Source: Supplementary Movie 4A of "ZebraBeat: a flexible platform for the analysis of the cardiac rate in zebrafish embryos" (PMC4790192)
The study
The authors build software that measures the heart rate of living zebrafish embryos from image sequences, using either the changing area of the heart chamber or the amount of blood cells in it. They test it at several ages, after drug treatments, and in embryos with altered genes.

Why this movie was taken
It documents one of the mutant lines used, nemo (nem) s838, which came from an ENU mutagenesis screen. It shows a live mutant embryo at 48 hours post fertilization. The line carries kdrl:GFP (endothelial and endocardial cells), and the legend title also lists gata1:DsRED (red blood cells), but this part is bright-field: colours are those of transmitted light, not reporters. Parts B and C are separate fluorescent movies. Single panel; no wild-type sibling is shown here. Frame interval, playback speed and scale are not given, and many frames are repeats.

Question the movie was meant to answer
What do the heart and the blood look like and do in a nemo mutant embryo at this stage?

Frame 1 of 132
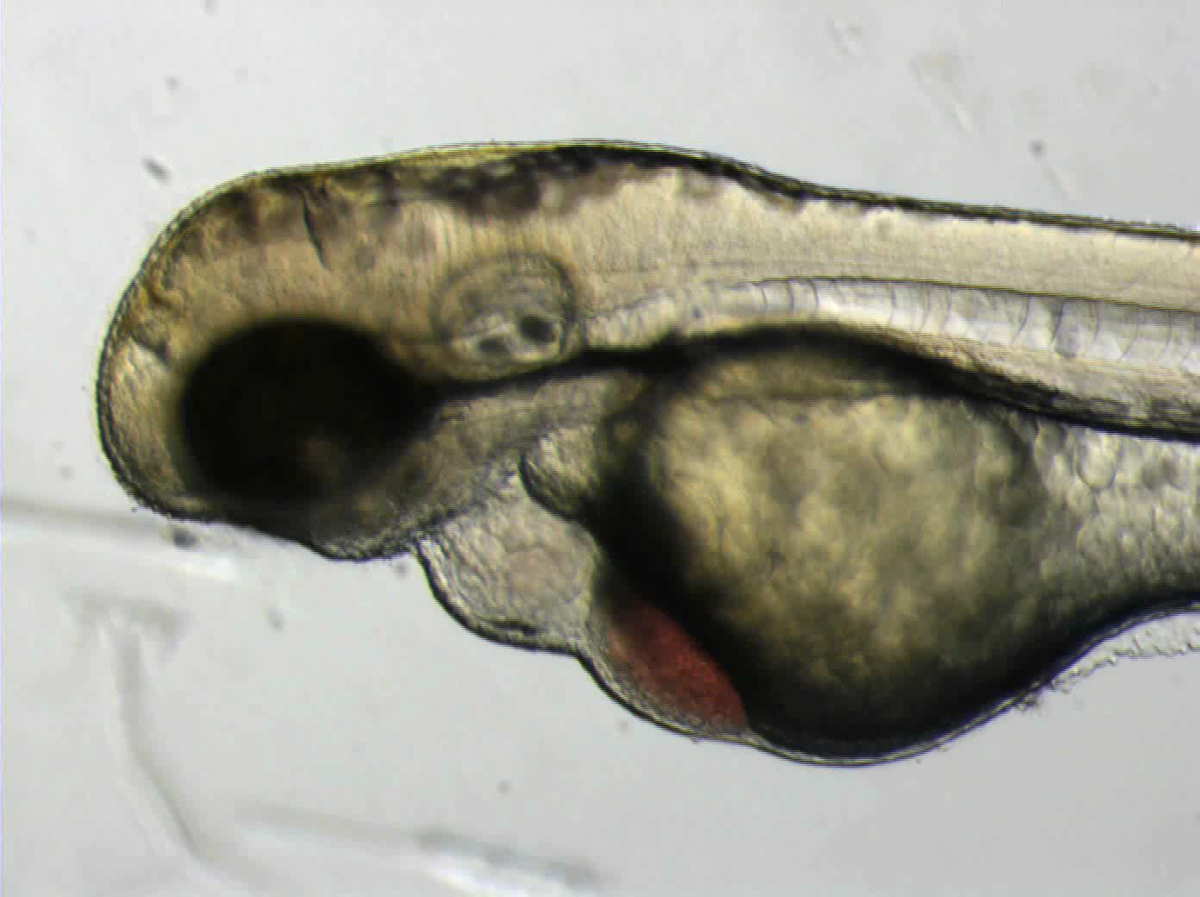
This is a living zebrafish embryo at 48 hours post fertilization, when the heart is normally a two-chambered pump. Venous blood crosses the yolk, enters through the sinus venosus, and is driven by waves of myocardial contraction through atrium, ventricle and outflow tract into the arteries. Endocardium lines the chambers. Embryos this small get enough oxygen by diffusion, so a mutant can survive with little or no circulation. The movie asks whether the nemo heart beats, and whether its beating moves blood.

In this embryo the red cells have made haemoglobin, whose natural absorption marks them in transmitted light, but they are gathered in one dense pool against the front underside of the yolk. That is where venous blood approaches the heart, so it is probably held up in the inflow region, although blood leaked outside the vessels could look similar. The pericardial sac bulges beneath the head, suggesting oedema, and the tissue inside it shows no comparable blood content. Development elsewhere has advanced well: the eye is pigmented, the ear holds two otoliths, and the notochord is vacuolated. The defect therefore looks largely cardiovascular, though without a sibling this is tentative. One frame cannot show whether the heart contracts.

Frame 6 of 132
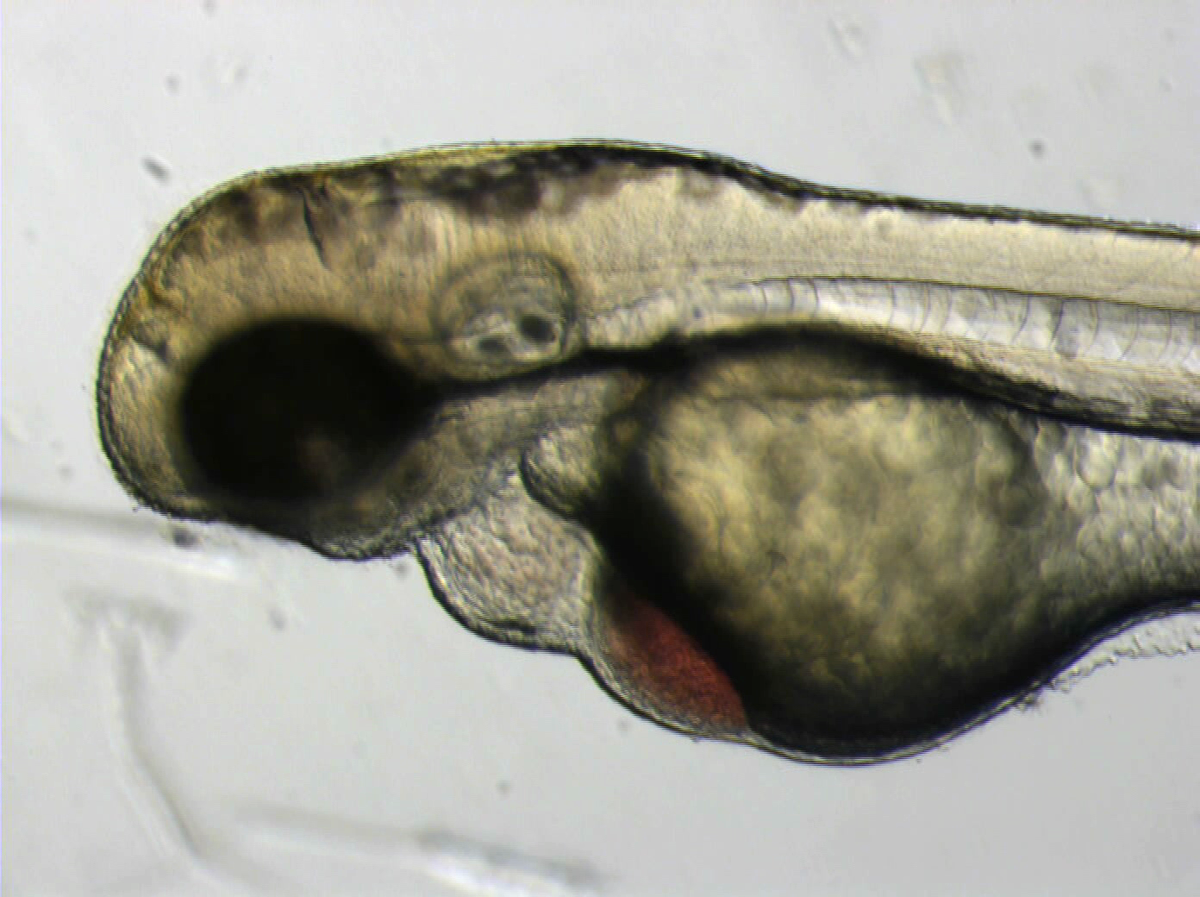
The heart is probably already moving, while the red cells beside it stay pooled. Inside the pericardial sac, the faintly tinted, rounded tissue next to the pool is redrawn over these few frames and its edge toward the yolk becomes more distinct, and it changes far more than the head, trunk or yolk do. A change confined to the heart fits a wall shifting with contraction better than drift of the embryo or compression, which would touch all tissues alike. It does not yet trace a full squeeze and refill, so I would not call it a complete beat.

The pool keeps its overall extent and density, with no stream leaving it toward the heart and none arriving from the yolk, so no bolus of blood is carried forward here. Its yolk-facing edge draws back by well under a hundredth of the eye's diameter, too little to interpret alone.

If the heart is contracting, it does not visibly carry blood onward. Weak muscle, a blocked or poorly connected inflow, a closed outflow, or blood outside the vessels could each explain that.

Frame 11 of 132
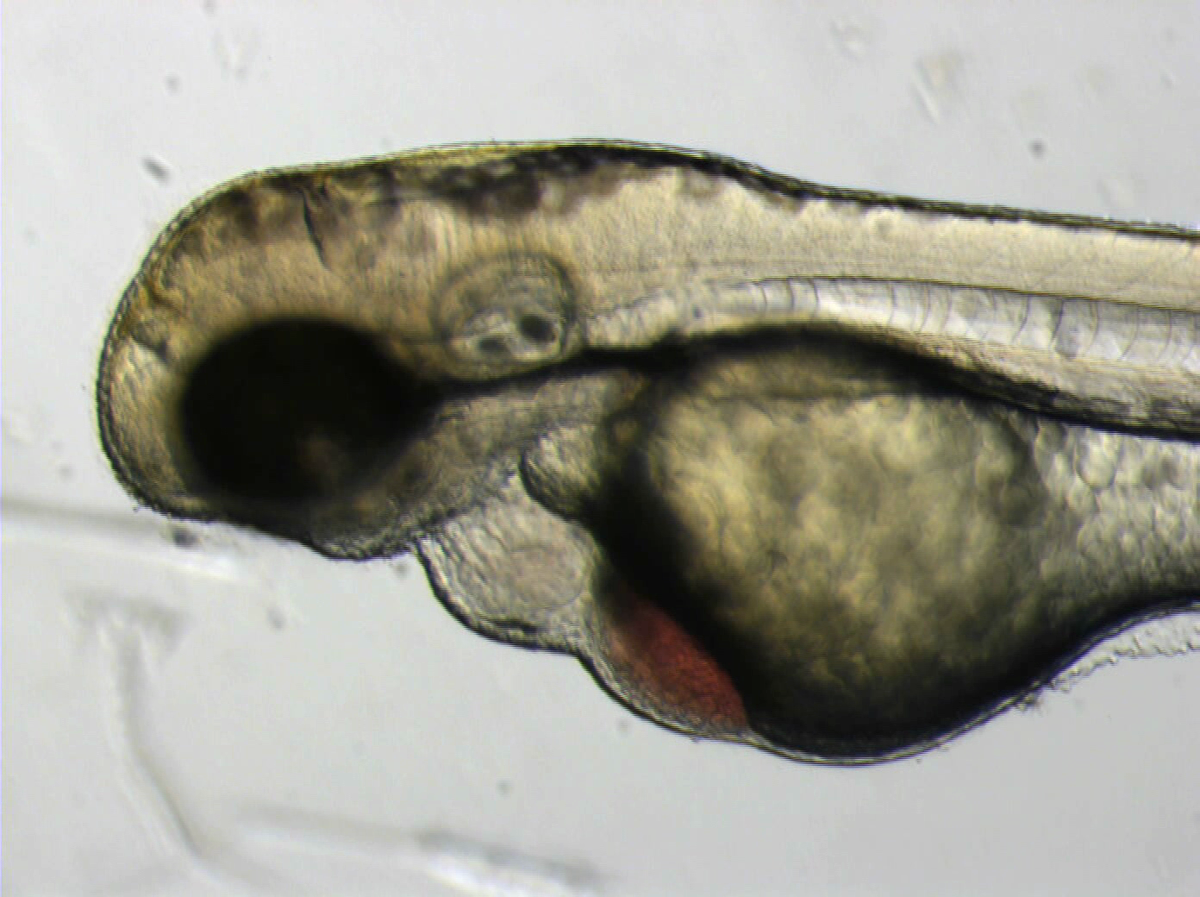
The heart is now visibly moving on its own, so its muscle probably contracts, yet no blood is carried away. Inside the pericardial sac, the broad, grainy tissue beside the yolk gives way to a smooth, tinted oval with a distinct rim, while the eye, ear and yolk stay in place. A local change like this fits a chamber wall changing shape or rolling through the focal plane, better than drift of the whole embryo. The sac wall is drawn very slightly inward at the same time, as expected if the heart beneath it moves. I cannot tell atrium from ventricle, or whether the oval is the contracted or the rounded, relaxed chamber.

The oval's faint tint shows no dense load of red cells, so the chamber holds little blood. The pool keeps its overall shape, but its yolk-facing edge shifts toward the yolk by somewhat under a hundredth of the eye's diameter, so the movement may reach the blood as a slight nudge. A completely silent heart is now less likely, which leaves weak pumping, an obstructed inflow or outflow, or blood outside the vessels as possible causes.

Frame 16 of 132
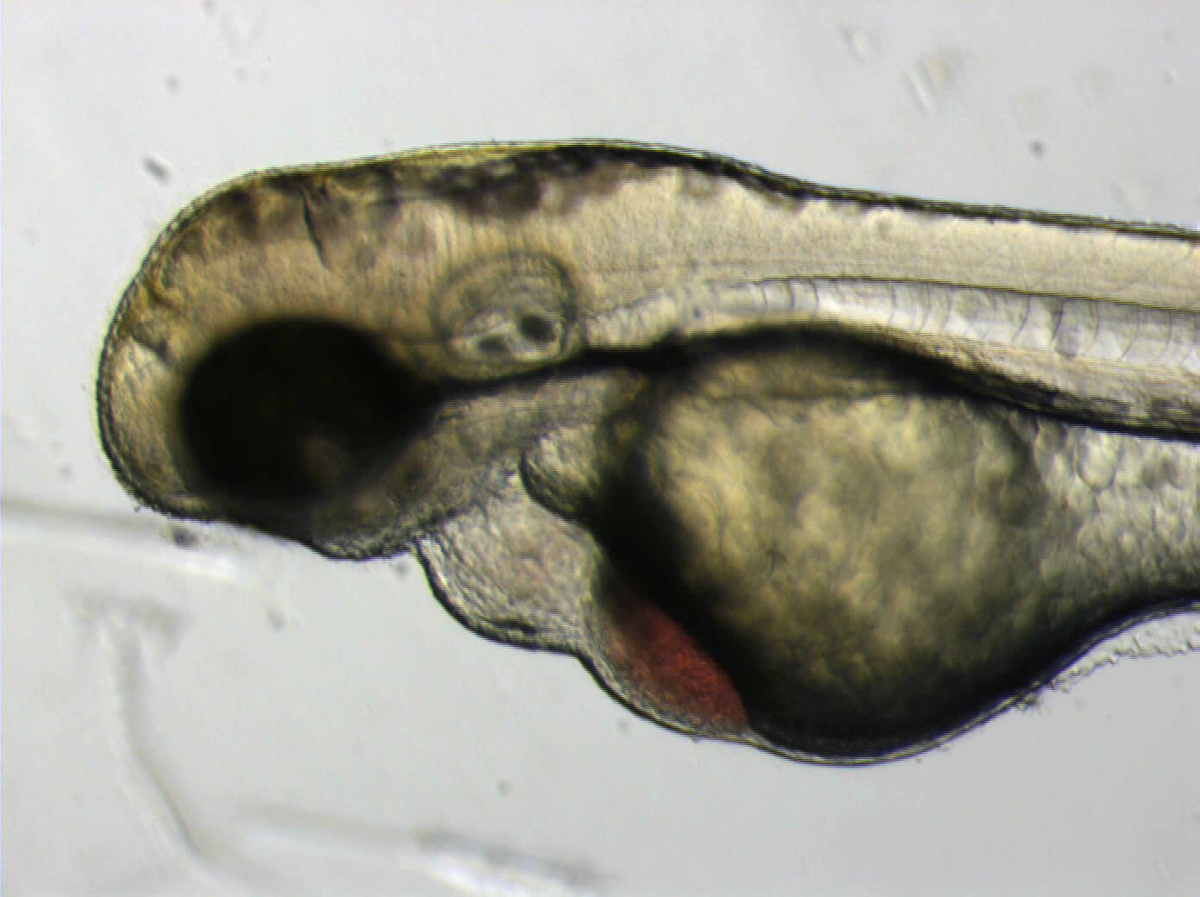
The heart wall has now moved back the other way, so the chamber is probably going through a contraction cycle rather than making a one-way shift. The smooth, rimmed oval in the pericardial sac held its form at first, then gave way to grainy tissue with a tinted core and no clear outline, much like its earlier appearance. The head, ear and yolk stayed in place, so the motion belongs to the heart. Its reversal makes active muscle more likely than drift, although repeated frames prevent me from estimating a rate. Either state could be systole: the oval may be the relaxed, rounded chamber or a drawn-in wall.

The sac wall eases back outward with the heart, and the pool's yolk-facing edge slips back toward the heart by about the tiny distance it had advanced. The blood therefore seems to be nudged rather than pumped, with no dense column of cells entering the chamber. Such a to-and-fro could come from pressure passing through an open inflow or simply from shared walls being tugged, so the cause of the missing transport remains open.

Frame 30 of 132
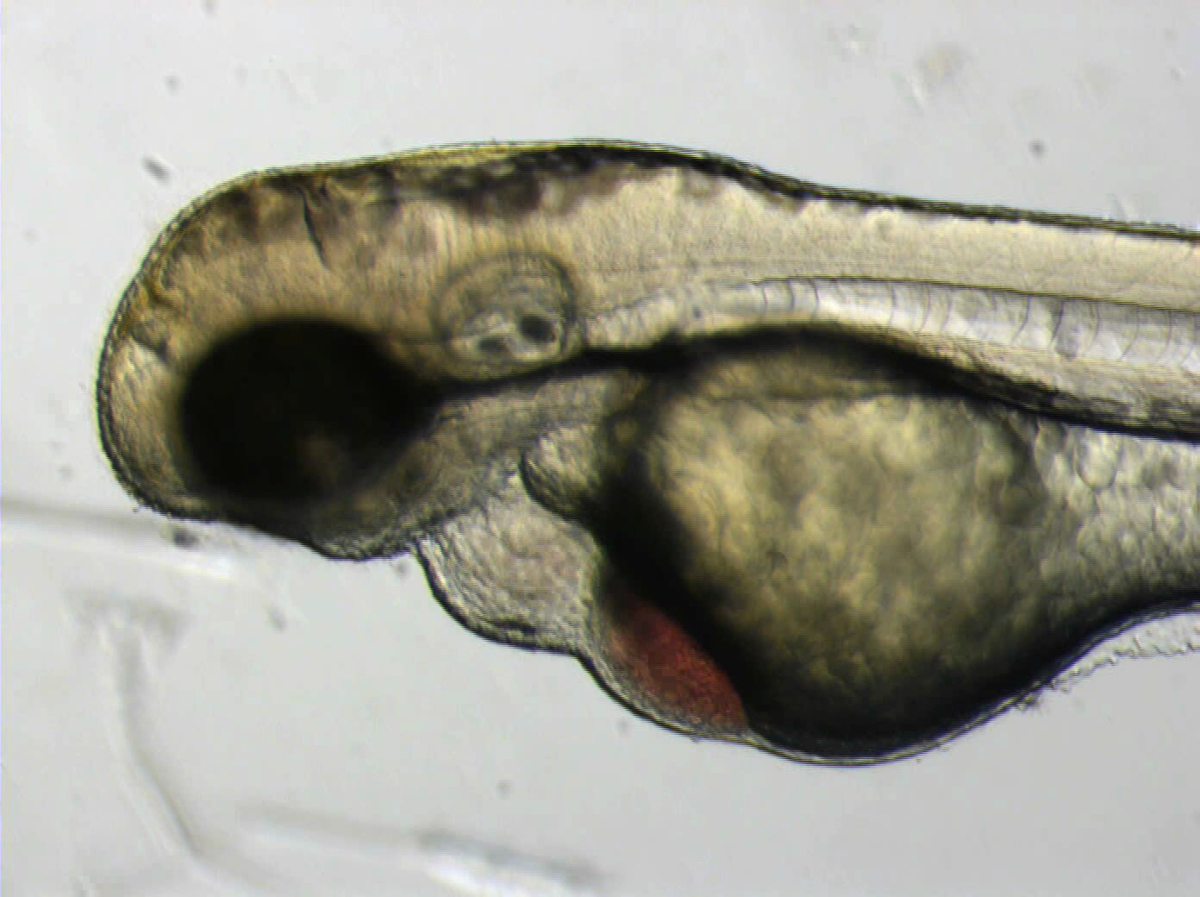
The heart completes about one more cycle of movement, and still produces no visible net transport of blood. Inside the pericardial sac, the tissue passes from grainy to a paler, rounder mass and back to grain, changing as much as in the earlier cycle while the head and ear hold still. The sharply rimmed oval does not clearly return, perhaps because the chamber is caught at a different phase or depth.

The red cells stay pooled beside the yolk, but they are not motionless. As the sac wall is drawn slightly inward, the pool's yolk-facing edge advances toward the yolk by about a hundredth of the eye's diameter, and it slips back when the wall relaxes. Each beat therefore probably rocks the pool without emptying it. Effective strokes would be expected to thin or renew such a pool, so a mere pause between beats explains the stagnation poorly. No column of cells is seen travelling to or from the heart. The faint tint in the heart could come from a few red cells or from overlying tissue. The sac shows no progressive swelling. Weak contraction and an obstructed inflow or outflow remain possible.

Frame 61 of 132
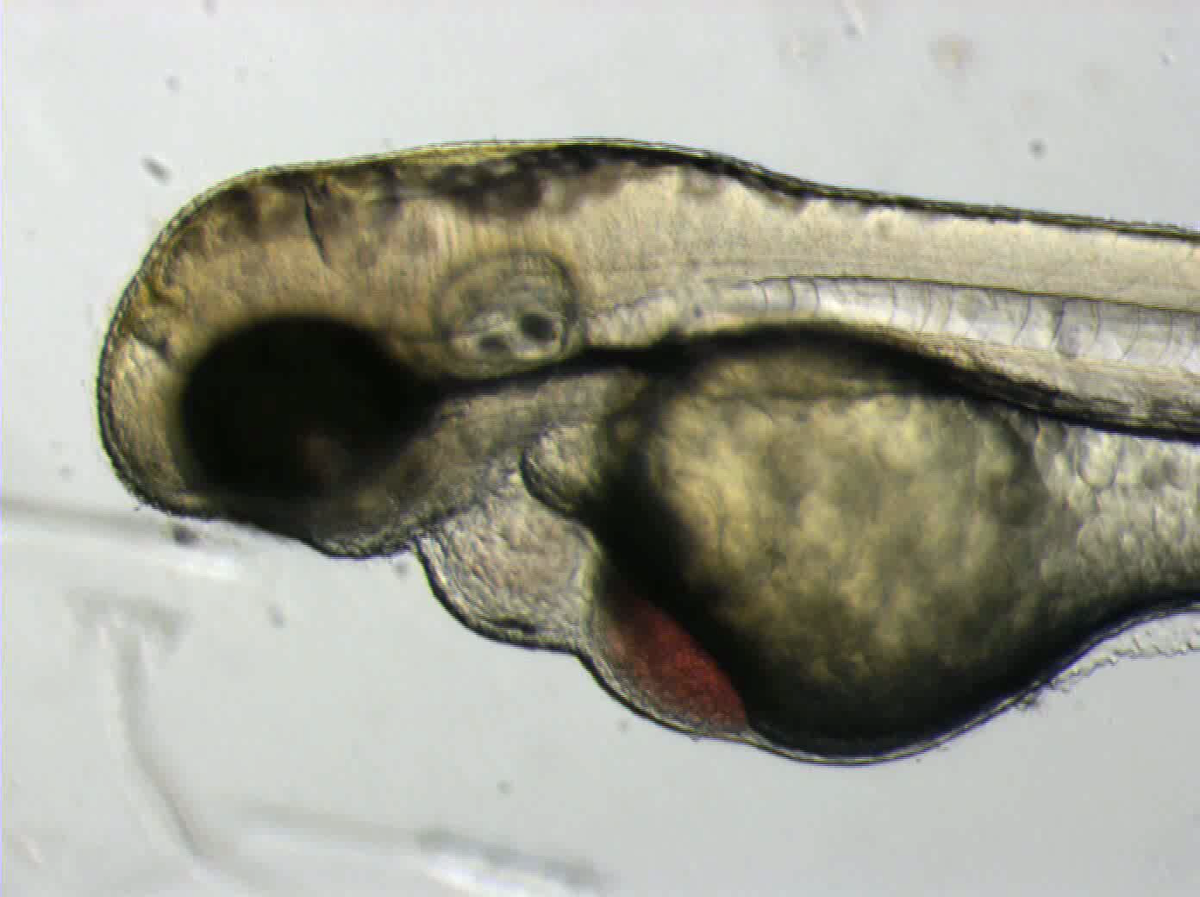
The heart keeps beating without moving blood onward. Within the pericardial sac, the rounded outline that seemed lost at frame 30 reappears between grainier states, and the tissue is now grainy with a faintly tinted core again. The sac wall over it is drawn in and released about twice in this interval, while the eye and ear show only a very slow drift, so a repeating contraction of the heart muscle is far likelier than a one-off shift. I still cannot separate atrium from ventricle or judge the strength of the strokes.

The pool's yolk-facing edge advances toward the yolk and falls back in step with the wall, by somewhat under to about a hundredth of the eye's diameter each time. The pool keeps the same average extent, and no dense blood fills the heart, so this is rocking rather than transport. Standstill of the heart cannot explain the stagnation, and blood wholly cut off from the heart becomes less attractive, although tugging through shared walls could also move the edge. Weak strokes or an obstructed path, including a closed outflow, still fit. The sac is no more swollen, so the embryo appears stable despite having no visible flow here.

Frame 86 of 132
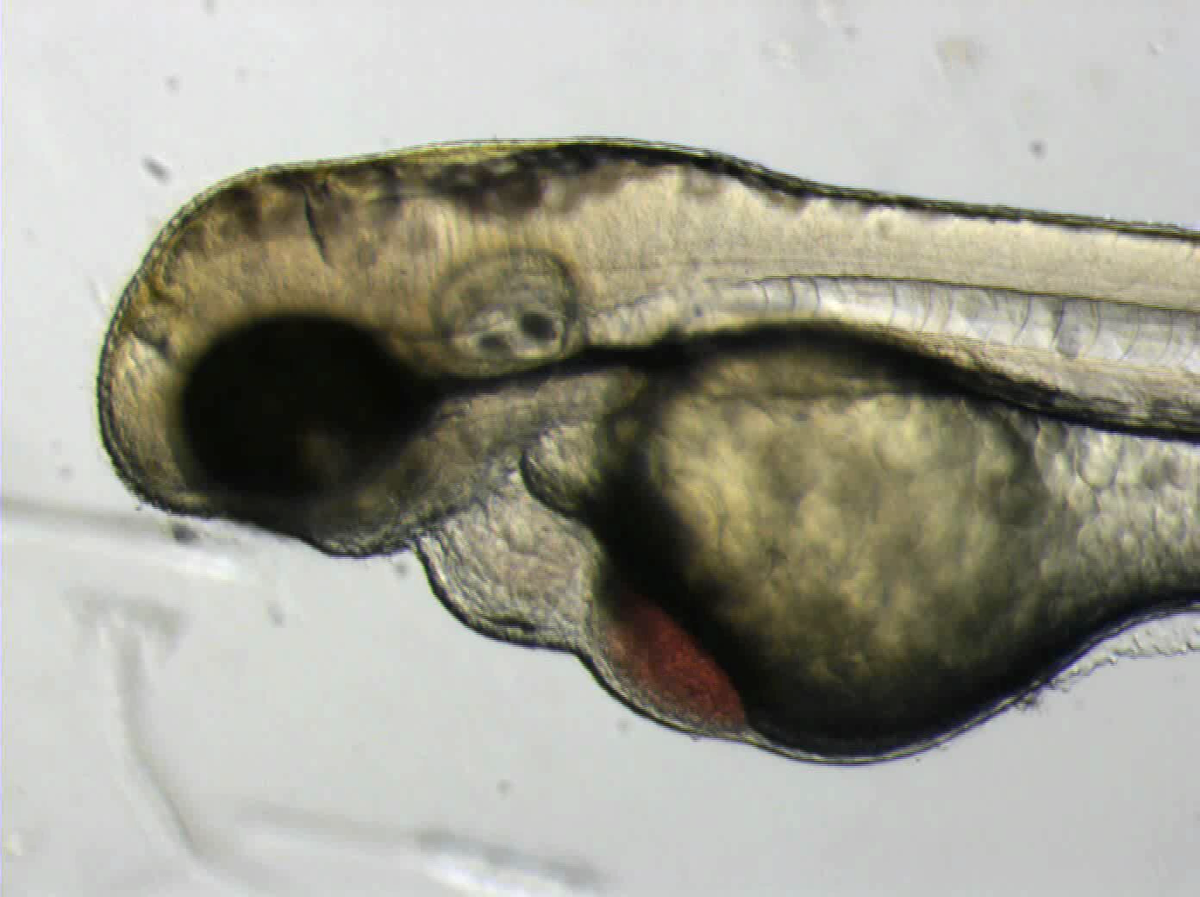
The embryo remains in the same state: the heart beats, and the blood beside it rocks but does not leave. Inside the pericardial sac, the tissue alternates between grainy and paler, smoother states about twice in this interval, and the sac wall is drawn slightly in and out with it, while the ear and the yolk behind barely move. The chamber's emptying and refilling cannot be followed directly, so stroke strength stays unknown.

The red-cell pool does not drain, but its yolk-facing edge moves to and fro with each cycle by about a hundredth of the eye's diameter, and it has just fallen back toward the heart at this frame. In an open, valveless inflow, a beat would be expected to nudge the nearby cells in just this way. The rocking therefore leans slightly against blood sealed off from the beating lumen, by a blocked inflow or leakage outside the vessels, although traction through neighbouring tissue could mimic it. The heart's tint stays pale, with no sign that red cells are accumulating there. The sac's swelling is unchanged, so the oedema is not visibly progressing over this interval.

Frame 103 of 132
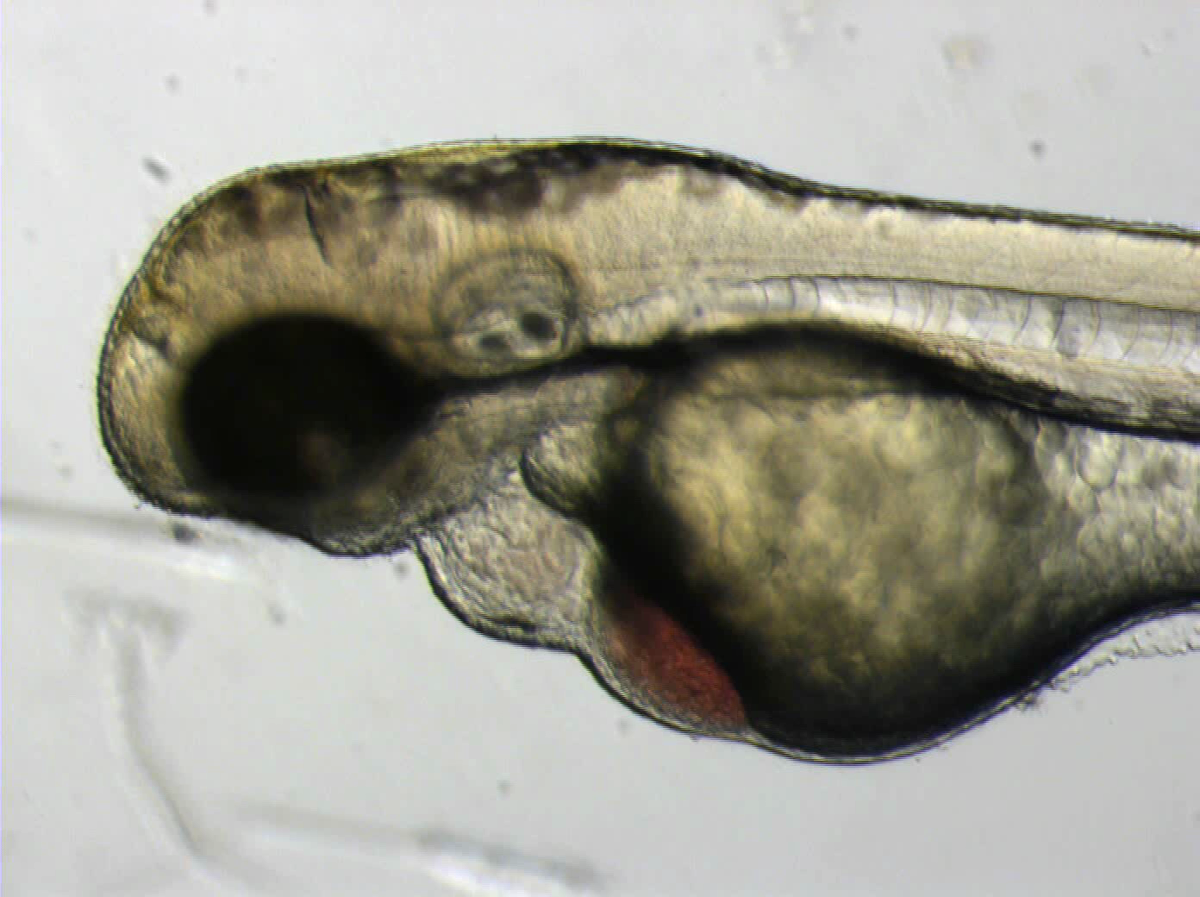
The nemo heart goes through another cycle, and still no blood is visibly delivered. Within the pericardial sac, the faintly tinted core becomes a smoother, rounder mass and then returns to grainy tissue, now with a curved edge facing the yolk, while the ear stays put. The sac wall again moves inward and back with the heart. This recurrence favours repeated contraction, so the heart muscle is excitable and able to shorten, though the view does not show how strongly. A beating heart without circulation is compatible with life at this age because the tissue can be oxygenated by diffusion; other zebrafish mutants survive several days in this state (PMC7969590).

The pool's yolk-facing edge advances toward the yolk as the sac wall draws in, by a little more than a hundredth of the eye's diameter, then retreats. The pool returns close to its former extent and the heart tissue stays pale, so there is no sign of net filling or clearing even after many cycles. The beat and the blood are therefore mechanically linked, yet the link yields no forward flow. Feeble strokes, or strokes working against a closed path, remain possible. The swelling of the sac is unchanged.

